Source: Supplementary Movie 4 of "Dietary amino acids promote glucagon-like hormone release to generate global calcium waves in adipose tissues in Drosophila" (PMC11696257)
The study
The authors image calcium live in the fat body of Drosophila, the fly equivalent of liver and adipose tissue, in whole animals and in dissected tissue. They ask what controls it, including adipokinetic hormone (AKH), a functional homolog of glucagon, and its receptor AkhR.

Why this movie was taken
To compare animals with and without AkhR while they move freely, rather than in dissected tissue. Several larvae crawl in a shallow agarose chamber under a coverslip. Both panels are labelled starvation. Left: Luc-i, the control. Right: AkhR-null, the receptor mutant. Lpp drives the calcium sensor GCaMP5G in the fat body (brighter when calcium rises); the caption gives the construct as GCaMP5G-T2A-mRuby3. Colour codes intensity, from dark/purple (low) to yellow/white (high). Stereo fluorescence microscope; the clock appears to be min:s, 00:00 to 06:35, about 5 s per frame. The scale bar length is not given for the movie (1000 µm in the matching figure panel).

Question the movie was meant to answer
What does fat body calcium do over time in freely moving starved larvae, and does it differ between control and AkhR mutant animals?

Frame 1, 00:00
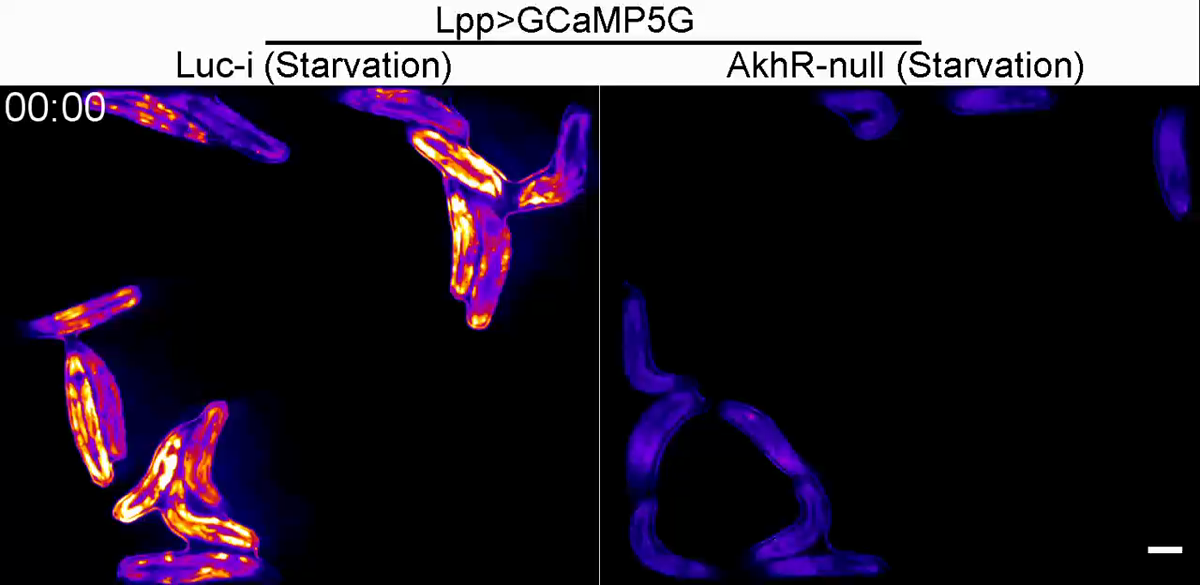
The larval fat body, a set of flat sheets and lobes running along both flanks, stores fat and glycogen and senses nutrients. In a starved larva, neuroendocrine cells of the corpora cardiaca release AKH into the hemolymph that bathes this tissue. Known work places AkhR, a G protein-coupled receptor, on fat body cells, where it raises cAMP and also calcium, through store release and store-operated entry, to favour mobilisation of reserves. Lpp-driven GCaMP5G reports that calcium, and removing AkhR tests how much of it depends on the hormone in an intact, crawling animal.

At the start, the starved controls already have high fat body calcium, but not uniformly. Some larvae are bright along most of both flanks, outlining the long lobes, while others are active only in patches or at one body end and dim elsewhere, so cells within one animal differ even though they share the same hemolymph. That patchiness suggests regional activity caught at different phases, possibly waves, though one frame cannot show movement. Every AkhR-null larva is uniformly dim, consistent with calcium near baseline without the receptor. Lower sensor expression could also dim them; the co-expressed mRuby3, which would check this, is not shown.

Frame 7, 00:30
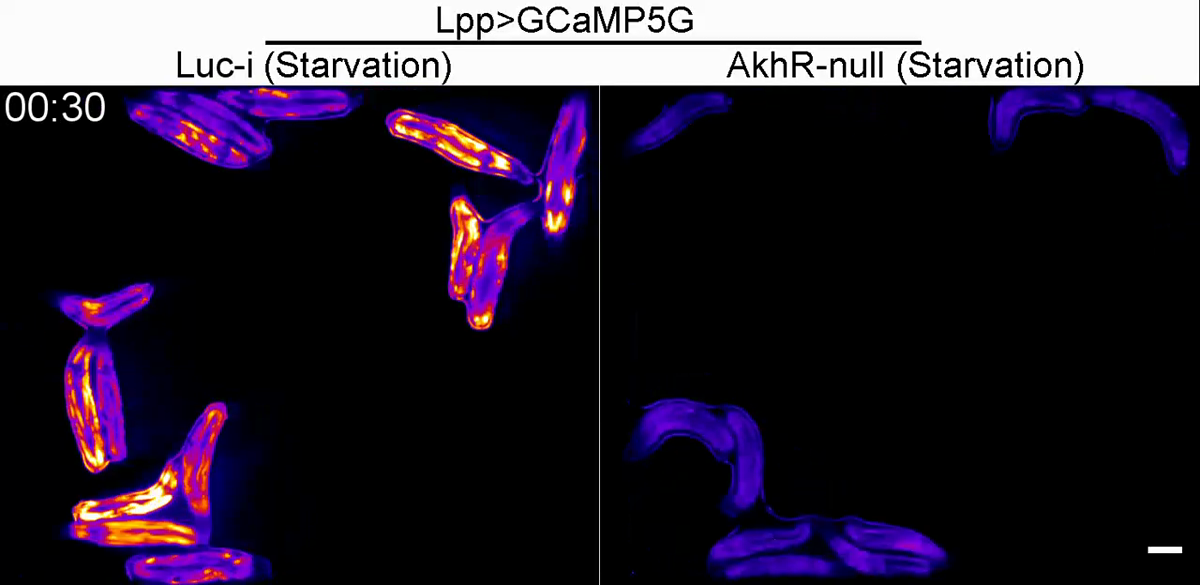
Fat body calcium in the starved controls is falling in much of the tissue over these 30 s, while some lobes stay fully active. The share of imaged control tissue in the upper half of the display scale drops from about 24% to 18%, as if many cells were recovering together. The small larva above the left-hand pair loses much of its lobe signal, keeping mainly one patch near its bend, whereas a neighbour in the lower group stays bright along its length. In the larva at the upper right edge, the bright patches near one end were there at 00:00 and persist as the animal swings round, so they are a stable active region rather than newly gathered activity. Circulating AKH probably permits this activity, with store release and refilling setting its local timing. Body rolling also changes which lobes face the objective, and I cannot yet follow a travelling front.

The AkhR-null larvae crawl and bend vigorously, yet their fat body remains dim. Movement and muscle contraction alone therefore do not evoke a comparable calcium rise, and the mutants' low signal is not due to immobility.

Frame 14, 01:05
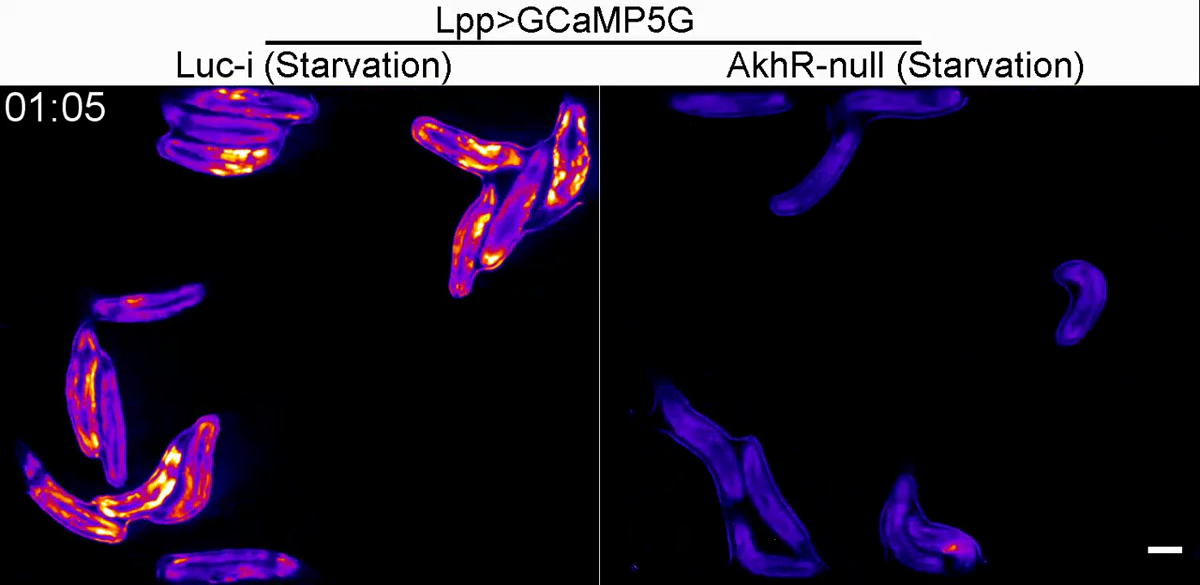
Fat body calcium in the larva at the upper right edge spreads along the body while most other starved controls go on declining. At 00:30 its activity is confined to one end. From 00:40 it lies almost still, its middle and far end brighten steadily, and by 01:05 the far end is nearly as active as the near end, without the near end fading much. Recruitment of more cells over about 35 s, by coupling or by staggered responses to shared AKH, fits this better than rolling, although it appears as scattered patches rather than a sharp front. In an immobilised larva from the same study, activity sweeps from head to tail in about a minute, so this tempo is plausible for the tissue. Meanwhile the small larva above the left-hand pair falls to one faint focus, showing that control cells also return toward baseline.

One AkhR-null larva in the lower group develops a focus near one end, faint by 00:40, clear by 00:50 and still confined at 01:05. The mutants are therefore no longer all uniformly dim. If this focus is fat body rather than an internal structure turned into view, the sensor works there and some cells can raise calcium without AkhR, probably through another receptor or spontaneous store release, but without recruiting the rest of the tissue.

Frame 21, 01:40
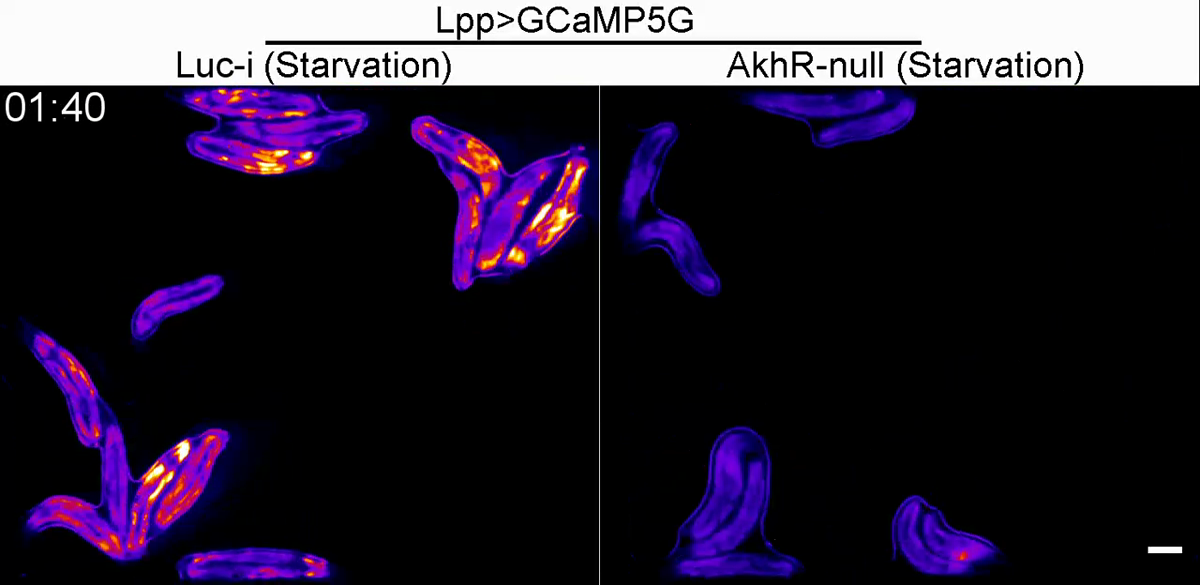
Fat body calcium across the starved controls has now fallen to a low point that many animals share. The proportion of control tissue in the upper half of the display scale is about 9%, against 12% at 01:05 and 24% at the start, and the dimming runs through the left-hand, lower and upper right groups. The small larva above the left-hand pair loses its last focus by about 01:35. The brighter member of that pair and the downward-pointing larva in the upper right group also dim substantially. In the lower group, one larva's long bright stretch narrows to a patch near one end by 01:30 to 01:40. The phase still differs between animals, since the larva at the upper right edge stays strongly active. A roughly common decline suggests an earlier shared trigger, perhaps handling, the start of imaging or starvation itself, followed by clearance, but nothing here identifies it.

The AkhR-null larvae remain dim while crawling and touching one another. The single focus stays confined near one body end, varying in brightness as that animal bends. Its persistence for about a minute makes a brief spontaneous transient less likely; sustained local calcium, damaged cells or a fluorescent internal structure remain possible.

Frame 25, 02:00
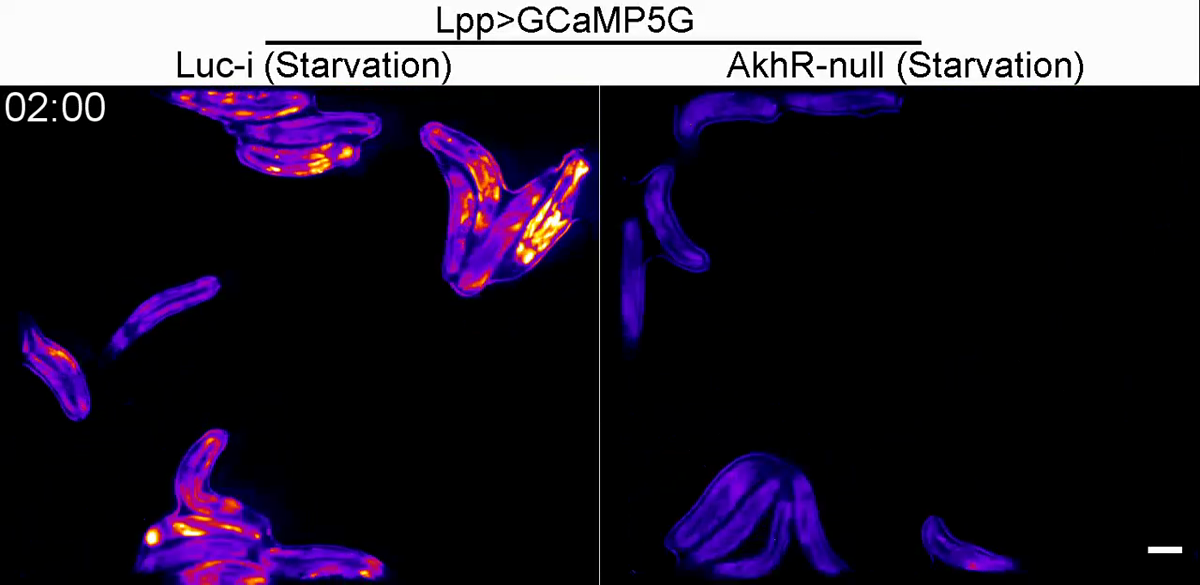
Fat body calcium in the starved controls stays near its low point overall, but active regions can persist or strengthen locally. One larva in the lower group keeps two bright lobe patches from 01:40 to 01:50. When the group rearranges, a strong signal shows at a body end and along one flank, probably the same patches carried by the turning animal, so this is not evidence of a new wave. In the larva at the upper right edge, the broad mid-body patch intensifies to 02:00 while the animal hardly moves, so calcium there is rising as its neighbours stay low. The brightest lobe in the top group weakens. The small isolated larva stays quiet for the full 20 s, so quiescence lasts longer than a brief gap between spikes. Even so, it looks slightly brighter than the mutants, perhaps from a higher resting calcium or more sensor.

The AkhR-null larvae, including newcomers, remain dim. The single focus keeps its place near one body end but is fainter by 02:00. It still recruits no neighbouring tissue, and bending could account for the fading.

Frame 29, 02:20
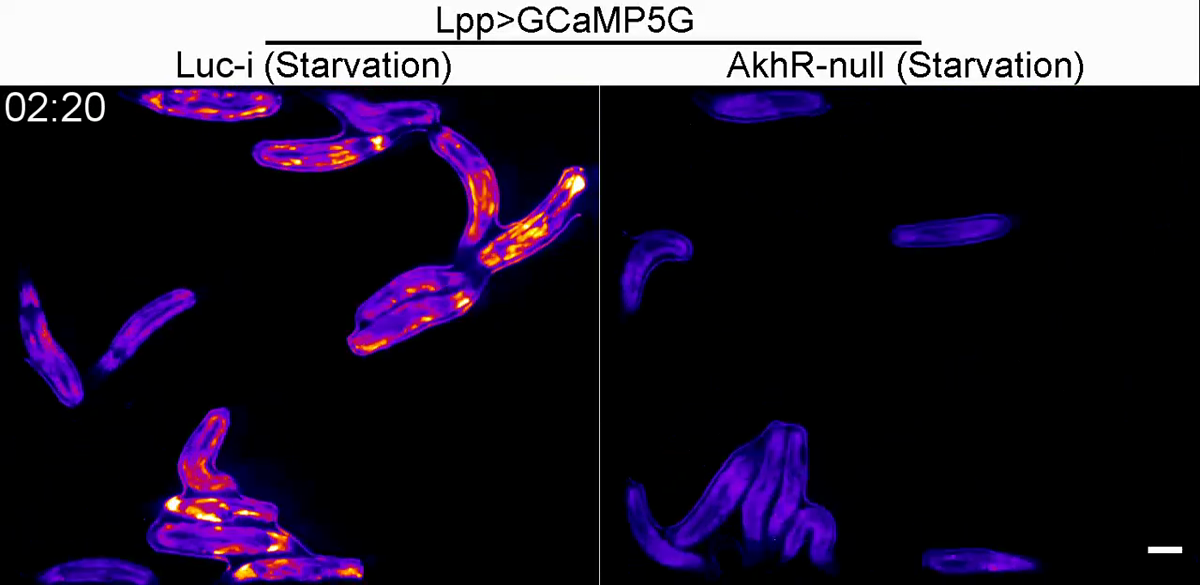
Fat body calcium in the starved controls stays regionally active, and one larva now separates signalling from posture fairly well. The larva at the upper right edge barely moves, yet its broad mid-body patch eases from near-saturated to moderate while a compact focus at its outer end brightens. Different fat body regions are thus probably rising and recovering separately within one animal, though slight rolling remains possible and no front links them. Its curved neighbour keeps the same mid-body stretch active throughout. A crawling larva from that group carries patches near both ends with a dimmer middle, so local activity survives locomotion.

The brighter member of the left-hand pair loses most of its flank signal, nearly matching its quiet partner, and a dim larva enters near the lower group. Low calcium is therefore also common in controls.

The AkhR-null larvae stay dim through crawling and bending. Their single focus is barely detectable by 02:20, without spreading, which makes a permanently fluorescent structure somewhat less likely unless it has turned away.

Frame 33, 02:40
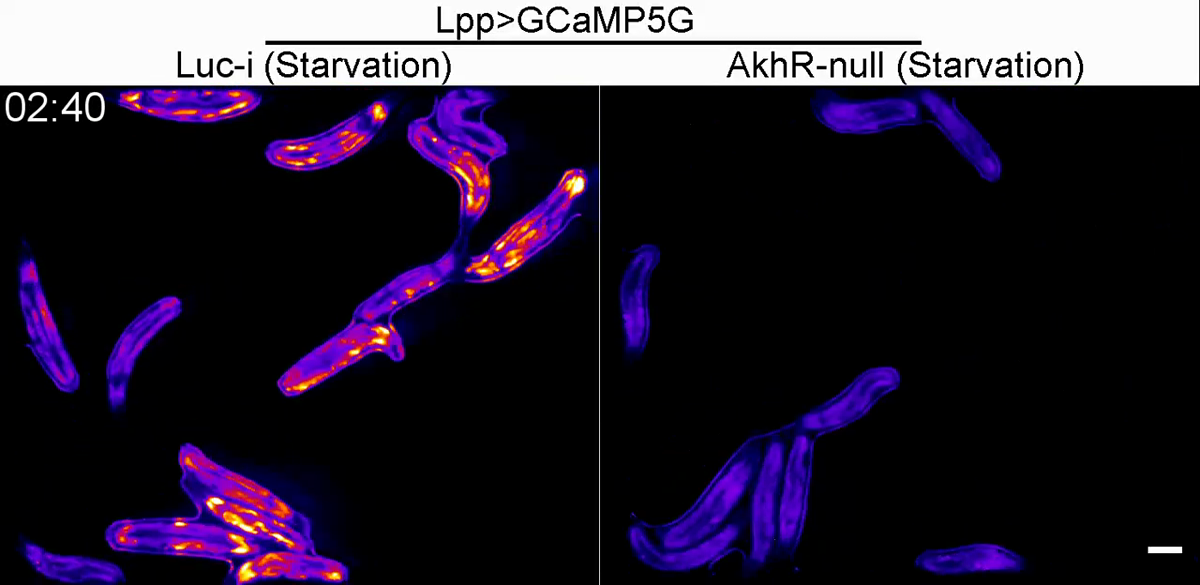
Fat body calcium in the starved controls has levelled off at its low point, with some regions sustained and others still recovering. In the larva at the upper right edge, which shifts only slightly, the end focus holds at full strength for the 20 s while the mid-body activity keeps easing, so neighbouring regions of one animal follow different courses. Its curved neighbour holds the same active stretch. The larva sliding out of the pair below them carries bright patches near both ends with it, and signal fills in along one flank between them by 02:40. That could be recruitment of nearby cells or a roll exposing more lobe. Of the left-hand pair, the animal at the edge keeps only a weak flank patch and the small larva is quiet throughout.

The AkhR-null larvae supply a useful posture control. Isolated animals crawl and reorient repeatedly, yet stay dim in each view, so hidden lobes are an unlikely general explanation for their low signal. The earlier focus is no longer evident, having risen and faded over nearly two minutes, which favours a reversible local event, though its loss from view remains possible.

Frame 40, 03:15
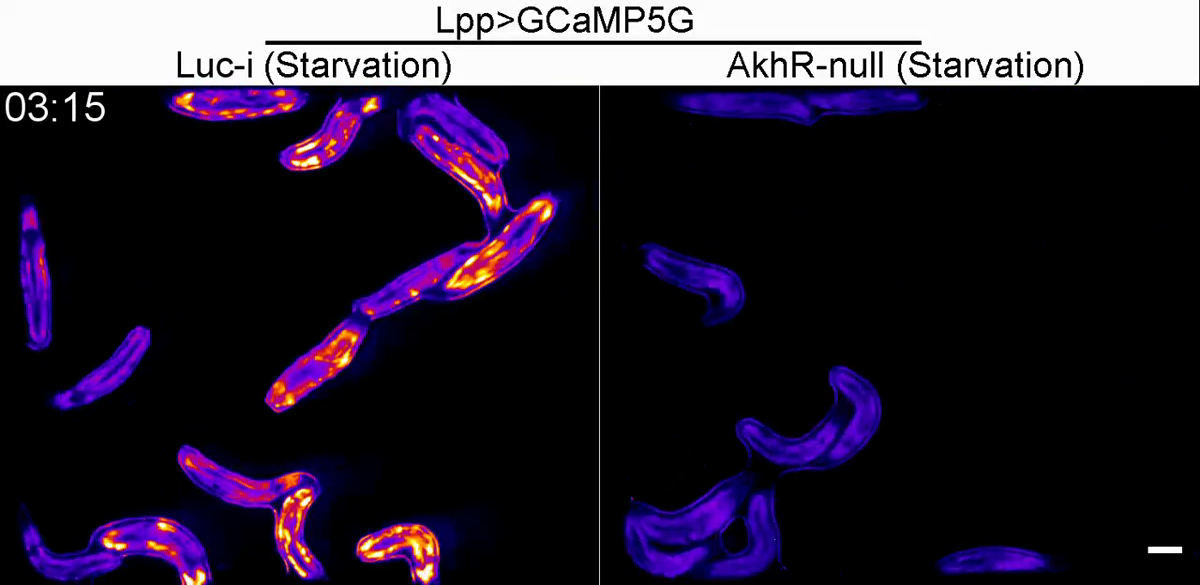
Fat body calcium in the starved controls is recovering across the group after the low point, so activity is not simply running down. The share of control tissue in the upper half of the display scale climbs from about 9% at 02:40 to 15% by 03:15. A renewed round of store release and calcium entry under continuing AKH could produce this, though neither is measured. Animals differ: in the lower group, which spreads apart, active members stay bright once alone, while the dim larva beside the group stays dim even when touching an active one, so contact does not pass activity between animals.

Regional plateaus last but are not permanent. The larva at the upper right edge holds its end focus until about 03:10, then it eases by 03:15 while mid-body activity stays strong, although the animal is sliding along its partner. Near the top, a larva intensifies at the end opposite its earlier bright tip, with bending as a possible contributor. No front is traceable.

The AkhR-null larvae separate, curl and meet again without any focus, so vigorous movement still does not substitute for the receptor.

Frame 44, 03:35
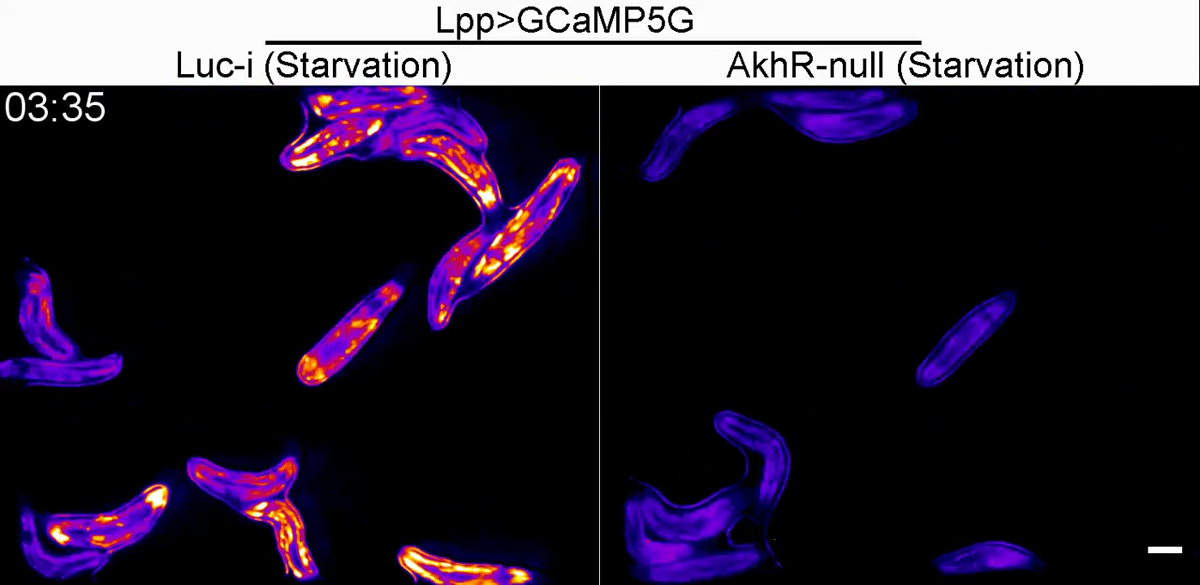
Neighbouring regions of fat body in the starved controls keep separate calcium time courses. In the larva lying alone between the two groups, the strong patch toward its inner end eases over about 10 s, while the focus at its opposite end persists to 03:35. The animal shifts only modestly, so regional recovery is more likely than a change of view, though some roll is possible. In the lower-left group, one larva keeps bright patches near both ends and a dimmer middle as it straightens and bends again. Store release, refilling and pumping are probably balanced differently from region to region beneath a common AKH supply. The end focus at the upper right edge has weakened but not gone out, so its easing by 03:15 was partial. No travelling front is visible.

One AkhR-null larva uncurls, breaks contact and crawls away within 20 s, staying dim in every posture. No mutant shows a new focus, so the earlier one remains an exception.

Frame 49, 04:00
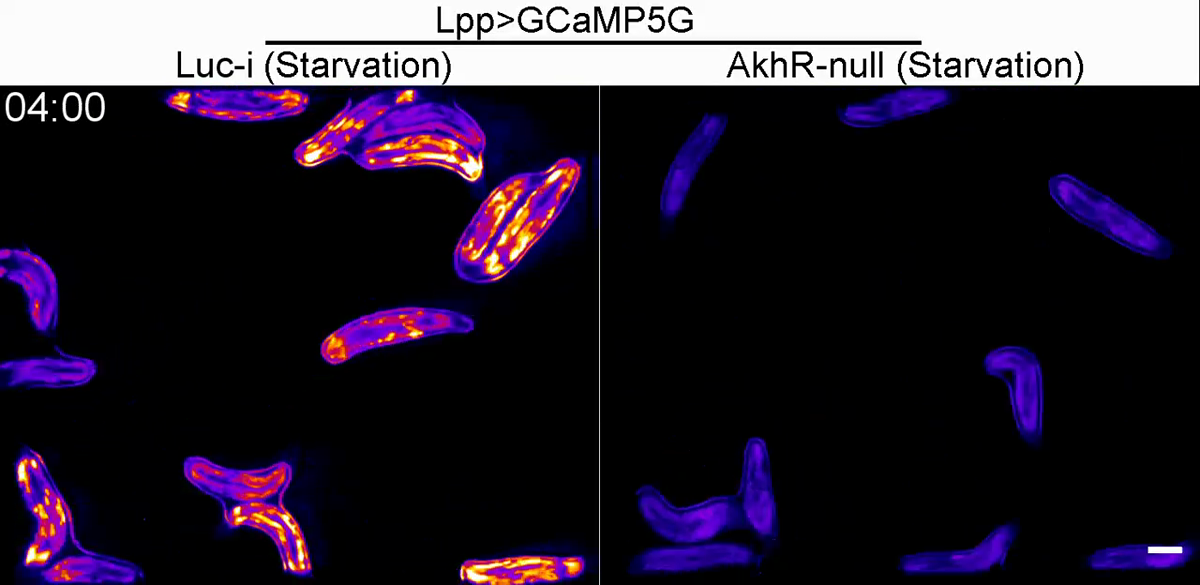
Fat body calcium in the starved controls goes on rising, and one resting animal now lights up from one end. The dim larva lying beneath the bright lower-left animal is quiet along its whole visible length until about 03:50. Its inner lobes near one end then switch on by 03:55 to 04:00, more than doubling in signal, while its other end stays at baseline. It barely changes place from 03:55, so this looks like a local onset, probably fresh store release in the first responding cells.

In the pair at the upper right edge, the less active larva slides alongside its bright partner, and its moderate patches become strong along much of its body by 04:00. In the top group, the curved larva's signal becomes a more continuous bright band along one flank, while its touching neighbour stays dim. Rolling may expose more lobe in both. The best evidence for a plateau is the nearly motionless central pair in the lower group: one larva stays bright and the other moderate throughout, each with much the same regional pattern.

The AkhR-null larvae scatter, bend and briefly touch, yet all stay dim without a focus. Their faint signal barely changes with posture, again pointing to the missing receptor rather than viewing angle.

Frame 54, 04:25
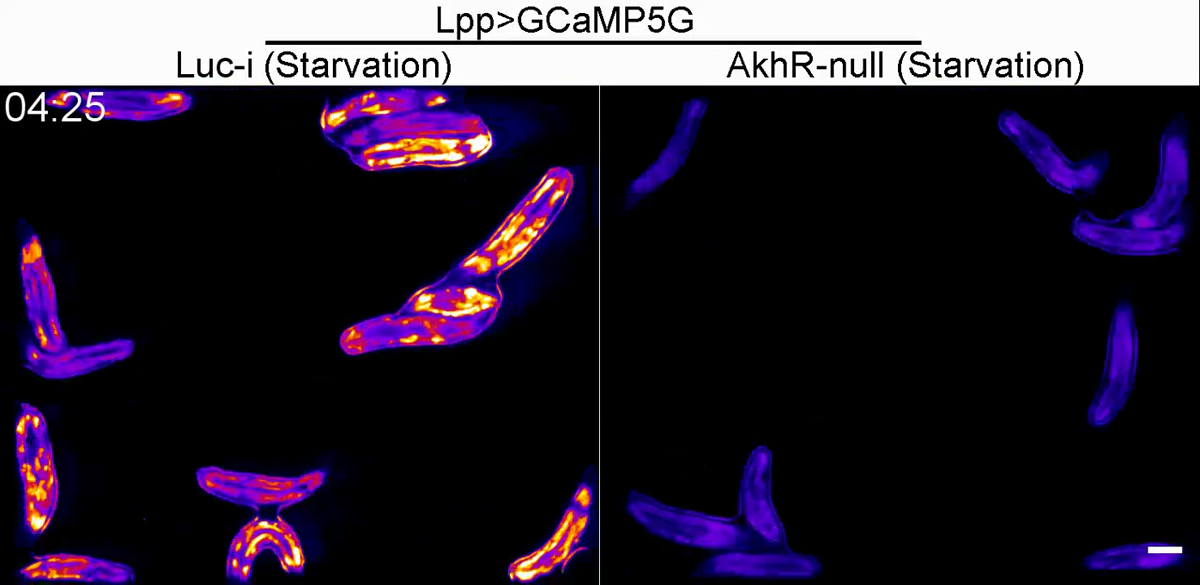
Fat body calcium in the larva lying beneath the lower-left animal spreads inward from the end that switched on before 04:00. By 04:25 its second quarter is nearly as active as the first and the third quarter is starting to rise, while the far end is still near baseline. The animal stays in place, so this stepwise advance is a slow front rather than a change of view, as expected if rising cells recruit their neighbours.

At the left edge, a mostly dim larva straightens and brightens near both ends, more strongly at its leading end, with a dim middle. In the upper right pair, one larva peels away, curls and settles against the isolated larva by 04:20. Its signal looks moderate while curled and bright again once settled, within 5 to 10 s, so folding and rolling explain this better than a calcium swing. The partner it left keeps its bright lobes, and the larva it joins keeps its end focus and scattered patches, so neither losing nor gaining contact visibly resets the tissue.

In one AkhR-null larva, a weak focus near one end becomes clearer from 04:15 as it meets another. Overlapping bodies could add signal, but a small receptor-independent rise is possible; it stays confined and far below control levels.

